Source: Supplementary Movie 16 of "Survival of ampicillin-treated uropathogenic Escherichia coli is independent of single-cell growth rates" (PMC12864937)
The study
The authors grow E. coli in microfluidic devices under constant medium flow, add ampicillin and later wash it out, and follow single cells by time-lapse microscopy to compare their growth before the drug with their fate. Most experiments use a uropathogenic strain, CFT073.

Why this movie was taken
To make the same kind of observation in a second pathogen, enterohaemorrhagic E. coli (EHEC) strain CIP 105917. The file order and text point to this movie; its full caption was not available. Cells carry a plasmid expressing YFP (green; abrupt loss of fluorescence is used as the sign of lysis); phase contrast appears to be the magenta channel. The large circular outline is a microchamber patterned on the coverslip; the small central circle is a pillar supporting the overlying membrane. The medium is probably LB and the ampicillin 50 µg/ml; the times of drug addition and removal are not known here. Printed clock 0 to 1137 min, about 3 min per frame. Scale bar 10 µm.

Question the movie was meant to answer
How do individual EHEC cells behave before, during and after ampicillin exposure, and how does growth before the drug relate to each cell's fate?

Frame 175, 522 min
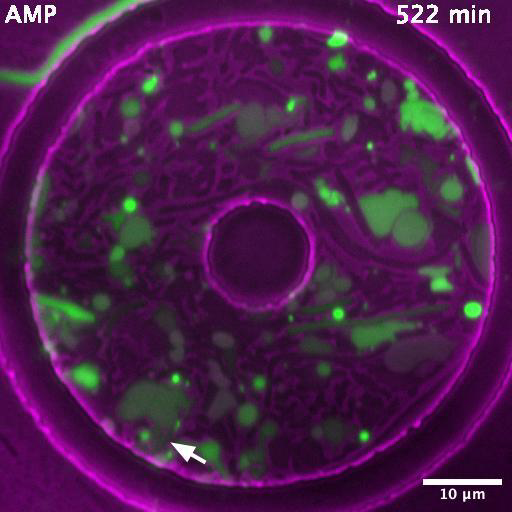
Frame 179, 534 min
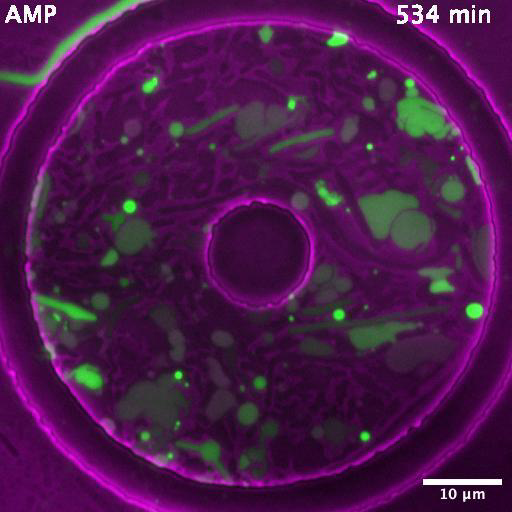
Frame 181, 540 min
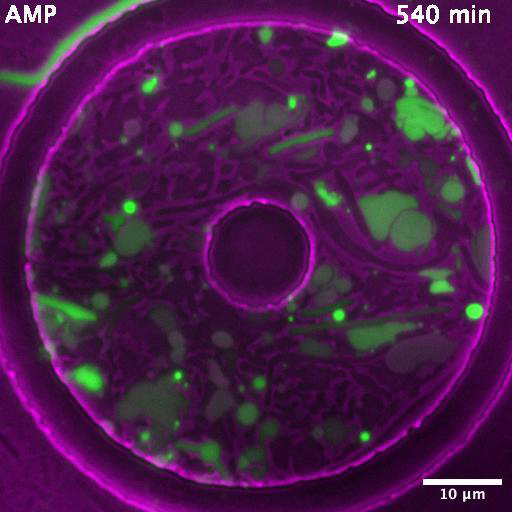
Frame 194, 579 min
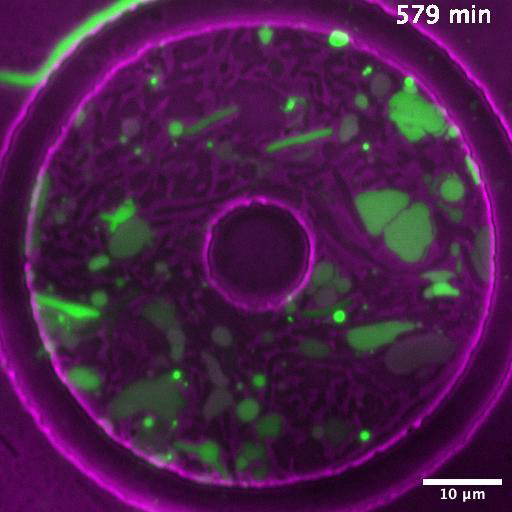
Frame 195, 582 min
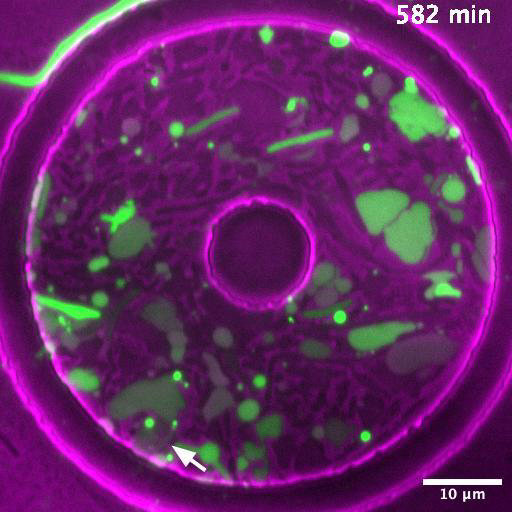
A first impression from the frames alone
The regrowing cell may be a remodelled, wall-damaged cell rather than a persistent intact rod. Seen: an arrested, dim, rod-shaped cell fades into haze by about 510 min. A rod is resolved there again only at about 711 min. At 810 min the recovering rods look nearly 2 µm wide, wider than pre-drug rods, and one descendant keeps a swollen end. Inference: an intact rod that simply waited should resume near its old width. Extra width, a deformed pole and later lysis of relatives fit a cell whose wall was partly lost and then rebuilt, possibly hidden against the leaky mass. The single recovery event therefore leaves two routes open: arrested rod, or partial return from a wall-deficient state.

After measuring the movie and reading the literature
One EHEC survivor regrows too wide, then narrows
In this film the one E. coli lineage that restarts growth after ampicillin comes back as rods about 1.5 to 2 times the normal width and returns to normal width over some hours, but the film cannot show whether the founder had lost wall, was an intact rod that widened on restarting, or was a different fragment.

Ampicillin blocks wall synthesis. A survivor that only waits should restart near its old width; one with a damaged wall might restart misshapen. The first reader proposed the second for the EHEC survivor. Two tests this needs could not be made: there is no wall marker, and the cell's outline cannot be followed from about 513 to 660 min. What follows is one lineage, 1 of 1 in the only EHEC movie.

Before drug, rods are 0.9-1.2 µm wide and the arrowed cell, bright and growing, 0.84-0.88 µm. Under drug a thin dim rod of about 0.6-0.75 µm lies at the arrow at 411-504 min. It then merges into diffuse signal from lysing neighbours. That is loss of visibility, not evidence of lost shape.

A body returns at 714 min at 1.11 µm, a near-normal width, and reads 1.3-1.65 µm through 771 min beside uneven haze. When the haze clears at about 780 min it reads 1.6, rising to 1.85 µm by 801-837 min; a fit separating width from blur gives about 2 µm. That is 1.5 to 2.1 times normal, depending on the reference. By eye, one cell has a swollen end and fades by 960-975 min. The clone's pooled width falls to 1.2 µm at 993 min and, after a bump in bundled cells, to 1.0-1.1 µm from 1065 min; some readings stay wide.

Controls: one neighbouring arrested rod stays 1.0-1.2 µm, but only to 729 min. 0 of 3 UPEC survivors in LB become this wide, though one, S1, widened by a third. They are another strain in emptier chambers. In M9, S6 shows wide and amoeboid bodies, not counted.

So the excess width and later narrowing are seen. Wall damage before restart is inferred and is my first choice at about 45%. An intact rod that widened only on restarting (30%) fits the near-normal reading at 714 min and the rise during elongation, which is part of the proposed refutation. A different fragment as founder (20%) fits the gap and a third body emerging beside the haze.

The paper calls this a growing cell that survives; its Fig. S4 could not be opened. It reports L-form-like survivors in M9, and an eLife study describes arrest, L-form-like growth, intermediates and regrowth from fragments. What is left is a width record for one EHEC lineage: a new case of a known kind.

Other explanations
(1) Intact arrested rod that widened only on restarting: about 30%. For: 1.11 µm at 714 min rising to 1.85 by about 801 min; S1 widens modestly yet stays a rod. Against: swollen end and fading relative (by eye); 0 of 3 LB survivors reach such width. (2) The founder was another fragment in the haze: about 20%. For: no outline 513-660 min; a third body near (160,425) emerges when the haze clears at about 780 min; regrowth from left-behind bodies is published. Against: same place and similar axis; authors' arrow. (3) Others together, about 5%: focus or display (against: box fit; neighbour rod, but only to 729 min); flattening by the membrane or chamber, not measured; ordinary LB growth (against: pre-drug widths).

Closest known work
Nearest: PMC12074638 (eLife 2025, passages opened): growing E. coli survivors of ampicillin show arrest, L-form-like growth, intermediates, and rods regrowing from left-behind bodies. PMC12864937 (source, passages opened): L-form-like survivors recovering through irregular shapes in UPEC in M9. Left as new after these: only a width time course for one EHEC lineage in LB; the kind of recovery is known. PMC7991099 (passages opened): rod to L-form and back in microfluidics, helped by narrow spaces, in osmoprotective and mostly anaerobic conditions. Abstract only: PMC9603335 and PMC6763468 (pathogenic E. coli L-form switching), PMC6463199 (giant protoplasts returning to rods).

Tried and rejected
Tests that could not be run or failed: continuity across 513-660 min (no outline in YFP or phase); wall or membrane readout (none in the data); matched EHEC survivor (no other movie); focus control after 729 min. Gaussian and box fits fail before the haze clears, giving 0.25-3 µm, so widths at 714-771 min rest on one method. High-pass frames make the reappearing rod look narrow, a filter effect. Tracing of S3 found no rod at 600-628 min, so S3 tests only regrowth. S2 regions at 360-440 min include a neighbouring round body (90th percentile 1.84-2.13 µm); medians were used. Phase too weak after compression. Fig. S4 picture not viewable.

